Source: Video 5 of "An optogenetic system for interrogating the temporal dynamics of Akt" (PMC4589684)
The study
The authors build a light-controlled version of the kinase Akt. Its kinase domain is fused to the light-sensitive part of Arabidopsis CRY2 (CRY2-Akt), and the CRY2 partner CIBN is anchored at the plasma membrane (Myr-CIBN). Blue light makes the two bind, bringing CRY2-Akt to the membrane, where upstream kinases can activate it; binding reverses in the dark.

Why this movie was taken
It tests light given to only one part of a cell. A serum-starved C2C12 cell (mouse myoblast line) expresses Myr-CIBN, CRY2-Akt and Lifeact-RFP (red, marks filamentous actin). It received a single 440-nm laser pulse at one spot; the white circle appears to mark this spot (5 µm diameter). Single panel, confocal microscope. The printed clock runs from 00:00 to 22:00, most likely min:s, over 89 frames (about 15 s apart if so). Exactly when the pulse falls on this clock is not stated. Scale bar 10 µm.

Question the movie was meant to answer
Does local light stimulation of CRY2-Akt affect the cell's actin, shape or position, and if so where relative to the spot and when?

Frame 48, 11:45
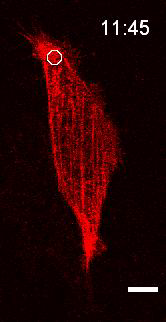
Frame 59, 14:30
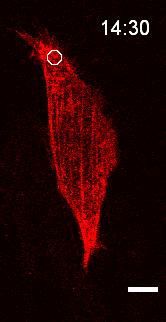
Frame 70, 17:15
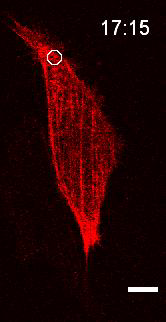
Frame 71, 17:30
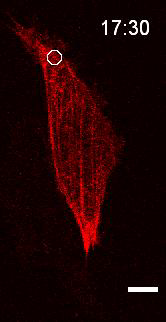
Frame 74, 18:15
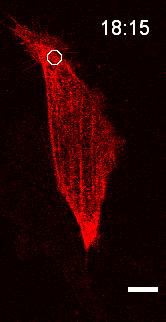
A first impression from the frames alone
The far end starts withdrawing about three minutes before lasting growth begins at the targeted end. Seen: actin at the far end drops below its pre-pulse range at about 10:45 and keeps shrinking to about 18:30. Lasting growth beyond the spot starts only at about 13:45, and the targeted end loses actin at 12:30 to 13:30, while the far end is already shrinking. If local Akt simply built a front that pulled the rear in, the front should move first. Inference: the first durable effect may be release or contraction of the opposite end, roughly 80 µm away, which then frees actin, membrane or tension for the front. Alternatively, one polarising signal acts on both ends with different delays, or the cell was already polarising by itself. The background asks about effects near the spot and does not mention a remote effect coming first.

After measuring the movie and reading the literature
Cell's far end shrinks before lasting front growth
In the one muscle precursor cell available, actin at the far end began a lasting decline minutes before the light-targeted end began its lasting growth, but the targeted end had already widened briefly around the pulse, so the far end leads only the lasting growth, and whether the light caused any of it is untested.

This is one cell and one pulse. No focal-light control movie, repeat, contractility reporter or membrane marker is available, so what caused the sequence cannot be tested.

A serum-starved myoblast was lit near its upper end at 07:30. The first reader saw the opposite end shrink before the targeted end grew, and proposed that far-end release might come first.

The main timing is right. Far-end actin leaves its pre-pulse range at 10:45-11:00, falls to 18 µm² at 18:15 and partly recovers; lasting growth beyond the spot starts at 13:45. All four threshold settings agree, and a threshold-free signal keeps the order. Drift and bleaching do not explain it.

The claim that the far end changes first does not hold. The front widened around the pulse: its step exceeds all 21 pre-pulse placebo windows at three of four settings, while far-end area shows no step at any. That widening lasts to about 11:15, then its right part collapses before one process elongates.

Several measurements weaken a clean front-first story. Front signal was already creeping up, image brightness jumped one frame before the pulse, and the brightness-normalised setting gives no significant step. A stricter rule delays total front area to frame 40, or to 60 when normalised. The far end's thin tip also shortened by about 3 µm around the pulse at three of four settings and rebounded. Which end responded first is therefore unresolved.

Release driving growth has little support. Far-end loss shows no change of pace when the front takes off, and area left of the spot stayed flat through five minutes of that loss. The tip's lasting retreat follows front growth in three of four settings.

I infer an ordinary polarity switch, either light-triggered or spontaneous. The paper reports a mean shift toward the spot with CRY2-Akt (N=30) and not in controls (N=31), but many control cells change direction too. In one HEK cell, recruitment stayed in and beside the lit box, arguing against Akt itself reaching the far end. The nearest paper opened shows local PI3K or Rac activation raising Rho at the opposite side of leukocytes; rear-before-front order is already described for fibroblasts.

The paper prints this cell at four time points and measures direction only. What remains new is the two-end timing in a single Akt-stimulated myoblast. Interest is modest. Many cells, with a kinase-dead control and a Rho or myosin reporter, would settle it.

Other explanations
A. Far-end release first, then freeing actin or tension for the front (first reader). For: far-end loss of about 36 µm² comes before frame 56; the far tip shortens about 3 µm at the pulse (3 of 4 settings). Against: front widened before the lasting loss; loss rate shows no step at frame 56 (-8.5, -5.4, -6.6, -9.4 µm²/min); area left of the spot flat through 5 min of loss, then +13.8 µm²/min; tip rebounds, and retreats lastingly after front growth in 3 of 4 settings. No short-lag correlation. Probability 0.2.
B. Spontaneous polarisation. For: front tip creep and right-flank shrinkage before the pulse; front rise begins at frame 23; one C2C12 cell remodels its ends before light; many of 31 control cells also change direction. Against: group mean shifts only with CRY2-Akt (control -0.17 to -0.27). Probability 0.45.
C. One signal acting on both ends with different delays. For: tip and front both change around the pulse. Against its direct form (CRY2-Akt reaching the far end): in 1 of 1 HEK cell recruitment spread only to adjacent membrane, and PM2 stays flat for about 70 s in Supp. Fig. 1d; that is a different cell type and shorter time. Probability 0.25.
D. Focus, bleaching, threshold. Rejected for lasting far-end loss (4 of 4 thresholds plus threshold-free). Open for the early steps at both ends because of the frame-30 brightness jump: 0.3.
E. Photodamage at the spot: no local collapse seen; no matched light control in these files.
A-C overlap, so they need not sum to 1.

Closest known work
Nearest: PMC13279283 (passages opened): opto-PI3K or opto-TIAM1 at one side of HL-60 cells activates Rho and myosin at the opposite side through membrane tension and mTORC2; it cites Dictyostelium Akt at the front linked to Paka at the rear. Same: local front signal, distal contractile response. Differs: leukocytes, PI3K/Rac input, Rho measured, many cells. Left as new: only the two-end timing in one myoblast given local Akt recruitment.
PMC7463699 (passages opened): states fibroblast polarity mostly starts with the rear before the front, citing others. Differs: no light or Akt.
PMC5863766 (passages opened): Dictyostelium, attractant front-first with delayed rear, repellent rear-first. Differs: chemical cues, seconds.
PMC5482063 (passages opened): optoPlexin, local retraction then distal protrusion about 75 s later. Differs: opposite sign, different receptor.
PMC9395190 (passages opened): phase shift between the two ends in migrating 3D fibroblasts. Differs: 3D, no Akt.
PMC7380942: search result only.
My searches found no end-by-end timing after local Akt activation.

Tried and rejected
Drift, duplicate frames, bleaching and threshold as causes of the lasting far-end loss. Cross-correlation of loss and growth: no usable lag. My first-draft statement that the far end was unchanged in the first minute: true for area, false for the thin tip, now withdrawn. My first-draft 'about 3 min' front lead: depends on the rule (4-5 frames by 3-SD total area; fails at the normalised setting), now narrowed. First mask script failed, replaced in a check. Video 3 as a base rate: qualitative only.

